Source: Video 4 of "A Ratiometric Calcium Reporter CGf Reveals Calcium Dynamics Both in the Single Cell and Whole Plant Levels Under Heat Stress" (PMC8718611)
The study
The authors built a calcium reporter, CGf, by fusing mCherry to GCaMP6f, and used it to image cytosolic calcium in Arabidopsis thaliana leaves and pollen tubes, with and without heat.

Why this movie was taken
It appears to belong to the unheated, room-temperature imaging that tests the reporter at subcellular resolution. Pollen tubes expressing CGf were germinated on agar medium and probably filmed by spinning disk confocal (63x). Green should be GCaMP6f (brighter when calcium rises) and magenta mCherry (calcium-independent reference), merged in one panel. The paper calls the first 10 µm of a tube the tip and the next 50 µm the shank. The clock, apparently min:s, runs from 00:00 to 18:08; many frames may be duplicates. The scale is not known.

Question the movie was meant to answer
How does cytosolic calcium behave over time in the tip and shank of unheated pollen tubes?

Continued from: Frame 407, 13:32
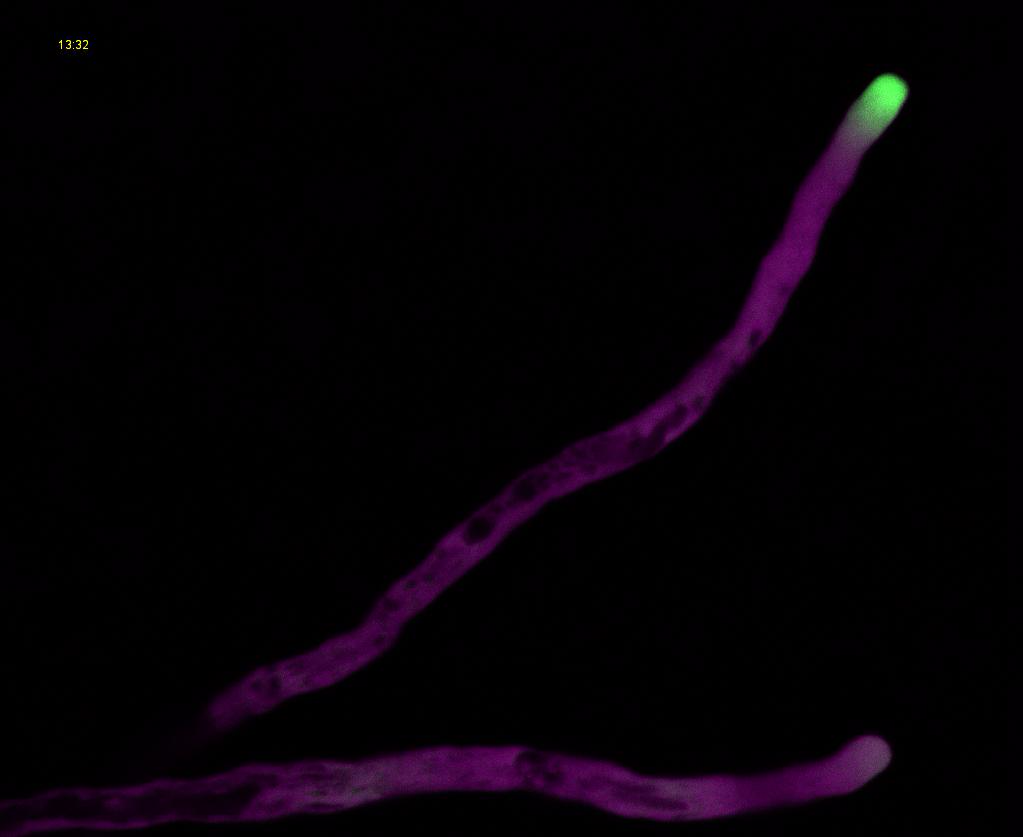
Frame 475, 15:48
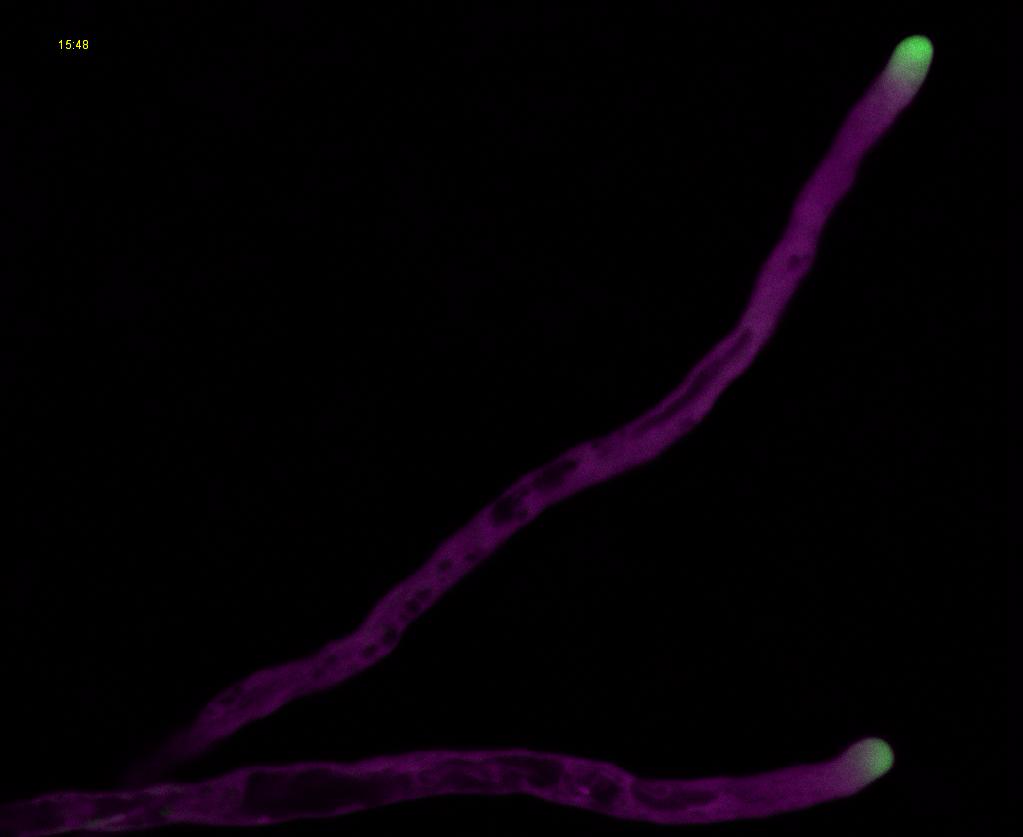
The lower tube continues to spike at its tip, and its growth is essentially arrested. The tip collapses ten times between 13:46 and 15:46, each time rebounding within some seconds, yet the apex advances less than a tenth of a width. Tip influx therefore persists without effective expansion; secretion or wall yielding may be limiting instead. Its shank is still active: calcium rises about five widths back at 13:48–13:52, in the near shank at 14:48–15:00, far back at 15:20, and along strands near the rear by 15:48.

By 15:48, large reporter-poor compartments, probably vacuoles, occupy much of this tube's shank just behind the probable sperm cells, squeezing cytoplasm into a thin periphery and strands. They appear within about 20 s, too fast for growth-driven filling, while the sperm pair and nucleus-like body ahead of them move tipward. Transport is likelier, though a focus shift could contribute.

The upper tip fluctuates from frame to frame but keeps a gradient, and its apex advances 1.4 widths. Its shank gives two strong, brief flashes, at 14:36 and 15:30, at the same place nine to ten widths back, each a single frame long. As earlier in this tube, repeated firing at one spot points to a fixed local source.

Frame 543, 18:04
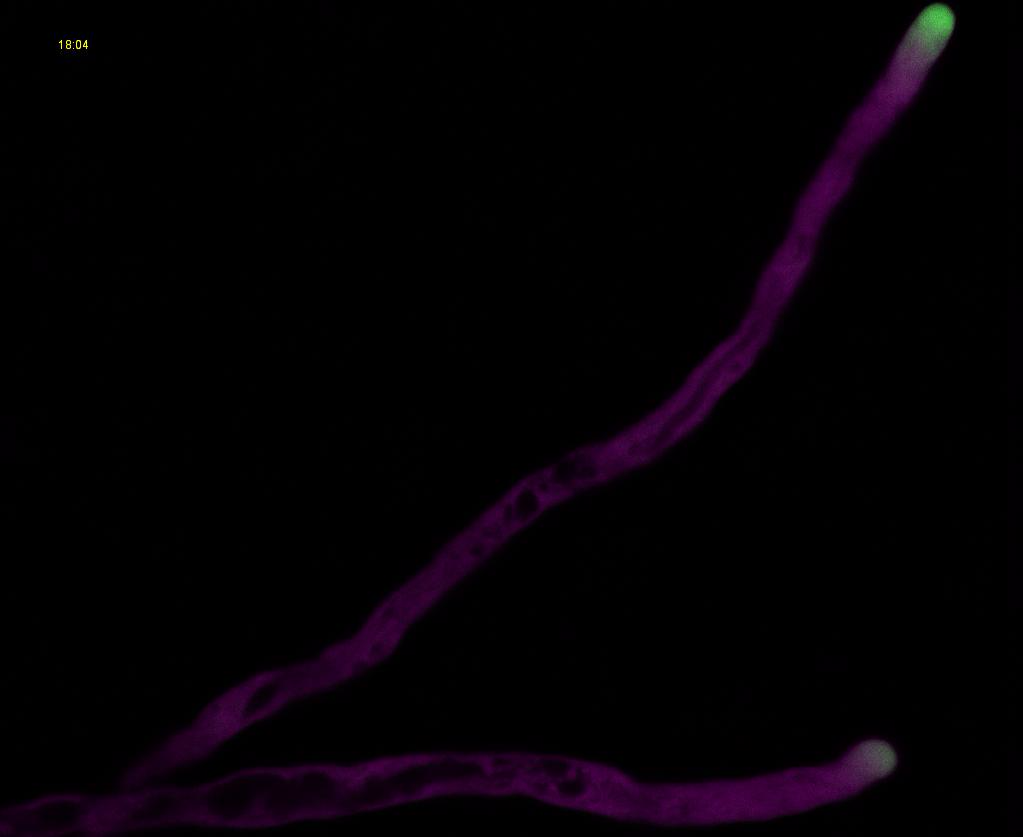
The upper tube fires another burst of shank calcium transients while it keeps growing. Single-frame flashes at 17:22 and 17:32 sit about fourteen widths back, another at 17:36 about eight widths back, and a longer one at 17:40–17:44 about twelve widths back, in cytoplasm around reporter-poor bodies. By 18:04 the shank has cleared. The sites switch on separately, with low calcium between them and the apex, which fits local store release or membrane influx rather than diffusion or one wave. The tip is low at 17:42, but over the recording this tube's shank rises do not reliably coincide with weak tips, so this pairing may be chance. The apex advances 1.1 widths, slowing to well under half its usual rate near 16:10, when tip GCaMP6f is also low.

The lower tip collapses nine more times between 15:56 and 17:58, with strong rebounds at 16:34, 17:28 and 17:48, while its apex barely moves. A near-shank rise about three widths back at 16:54–17:08 begins as the tip collapses. In this tube there is a weak tendency for shank rises to follow tip falls by a few seconds. Influx therefore persists, but brief peaks still do not restart growth. Even unheated, these tubes have dynamic tip calcium and brief shank transients.

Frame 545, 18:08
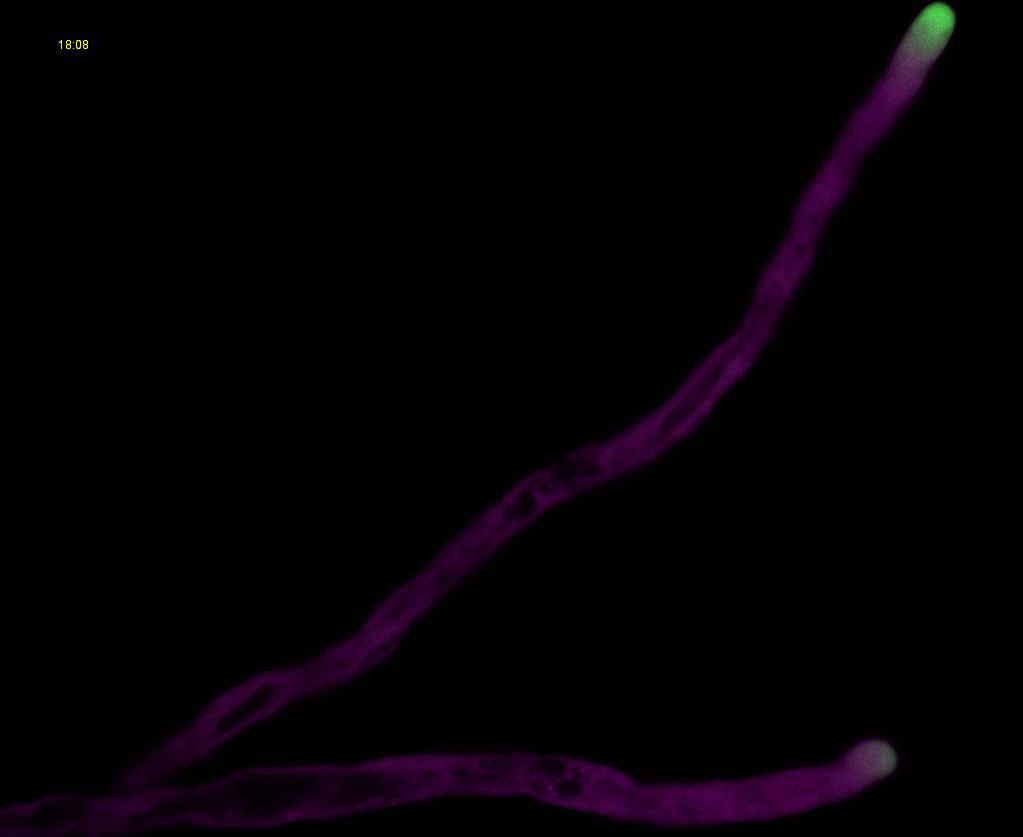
The upper tube keeps its tip gradient with a quiet shank, while the lower tube remains weakly polarised after falling almost to background at 18:00. No growth can be read from 4 s: even at the upper tube's earlier rate, its apex would move only a few hundredths of a width.

GCaMP6f at the upper tip weakens at 18:06 and is strong again by 18:08, with little matching change in mCherry or in the lower tip. Such one-frame swings have run through the recording without correlating between the tubes, so illumination flicker is an unlikely cause. They are probably real lapses in influx that are too fast to be followed at 2 s per frame.

Organelles rearrange within seconds. In the upper tube's oldest shank a reporter-poor compartment, probably a vacuole, lengthens rearward, and cytoplasmic strands between the lower tube's vacuoles shift. Vigorous remodelling in the stalled tube suggests its interior is still active, although focus shifts may contribute.

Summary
Each pollen tube is one cell extending only at its apex, where calcium entry balanced by rapid clearance probably sustains the GCaMP6f gradient. At 00:00 both tubes have this gradient, with low calcium along mCherry-marked shanks. Both then grow while their tip signals fluctuate independently within seconds. The upper tube advances about eleven widths by 18:08 at roughly 0.6 widths per minute and never fully loses its gradient. Its shank fires brief, strong transients throughout, including 00:20, 02:22, 08:46–08:58, 09:18, 14:36, 15:30 and 17:22–17:44. One fixed site fires at 02:26–03:08, 05:00–05:08, 05:36–05:40 and 06:12–06:20.

The lower tube advances about 2.7 widths by 09:00, slowing from about 04:10, with many shank rises, often around the elongated body that is probably its vegetative nucleus. From 08:54 its tip changes behaviour: calcium falls nearly to shank level and rebounds about every 16 s, 35 times by 17:58, while growth drops to 0.4 widths in nine minutes. In both tubes, two dark bodies trailing a longer pale one travel back and forth behind the tip, probably the sperm cells and vegetative nucleus. Vacuoles lie in the older shank, and both apices stay clear.

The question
Largely, yes. Unheated tip calcium is polarised but not steady. In the growing tube it fluctuates from frame to frame with no detectable period; in the stalled tube it spikes about every 16 s (interval spread about 5 s). This matches other Arabidopsis tubes, where steady growth lacks oscillations and growth arrest brings spikes about 17 s apart (PMC5853864). Shank calcium is usually low, broken by local rises lasting from one 2 s frame to 30 s, with low calcium between them and the tip. They switch on in place, not as a wave. Tip and shank are unlinked in the upper tube; in the lower, shank rises weakly tend to follow tip falls by a few seconds.

Swings near 2 s are undersampled. Upper-tip GCaMP6f is near the display ceiling for about the first six minutes, the merged panel gives no calibrated ratios, and mCherry fades, probably by bleaching, so long-term calcium trends are unsafe. Two tubes are also few.

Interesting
First, the lower tube slows minutes before its full calcium spikes begin, and they do not restart growth. Spiking may therefore be a consequence of arrest, with secretion or wall yielding failing first. The order is clear in this one tube, the cause a guess. Imaging CGf with an exocytosis marker, in tubes stalled on purpose, would show which fails first.

Second, shank transients return to the same places, such as the upper tube's site that stays put while the apex grows away, and many sit around the probable vegetative nucleus or sperm cells. They could be release from nuclear envelope, ER or vacuole, or local influx. I am confident that they are local and stationary, but not of their source. Faster ratio imaging with nuclear, ER and tonoplast markers, with store release or plasma-membrane channels blocked separately, would test this.

Third, the probable germ unit is transported, not just carried by growth: it outruns the apex, retreats nearly three widths by 08:10 in the lower tube, and keeps moving after growth stalls. Such back-and-forth movement is known for Arabidopsis sperm cells and can be modelled with kinesins linking microtubules and actin (PMC7921805). Movement is certain, identity likely, mechanism unproven here; sperm and nuclear markers with low-dose latrunculin or oryzalin would test it.

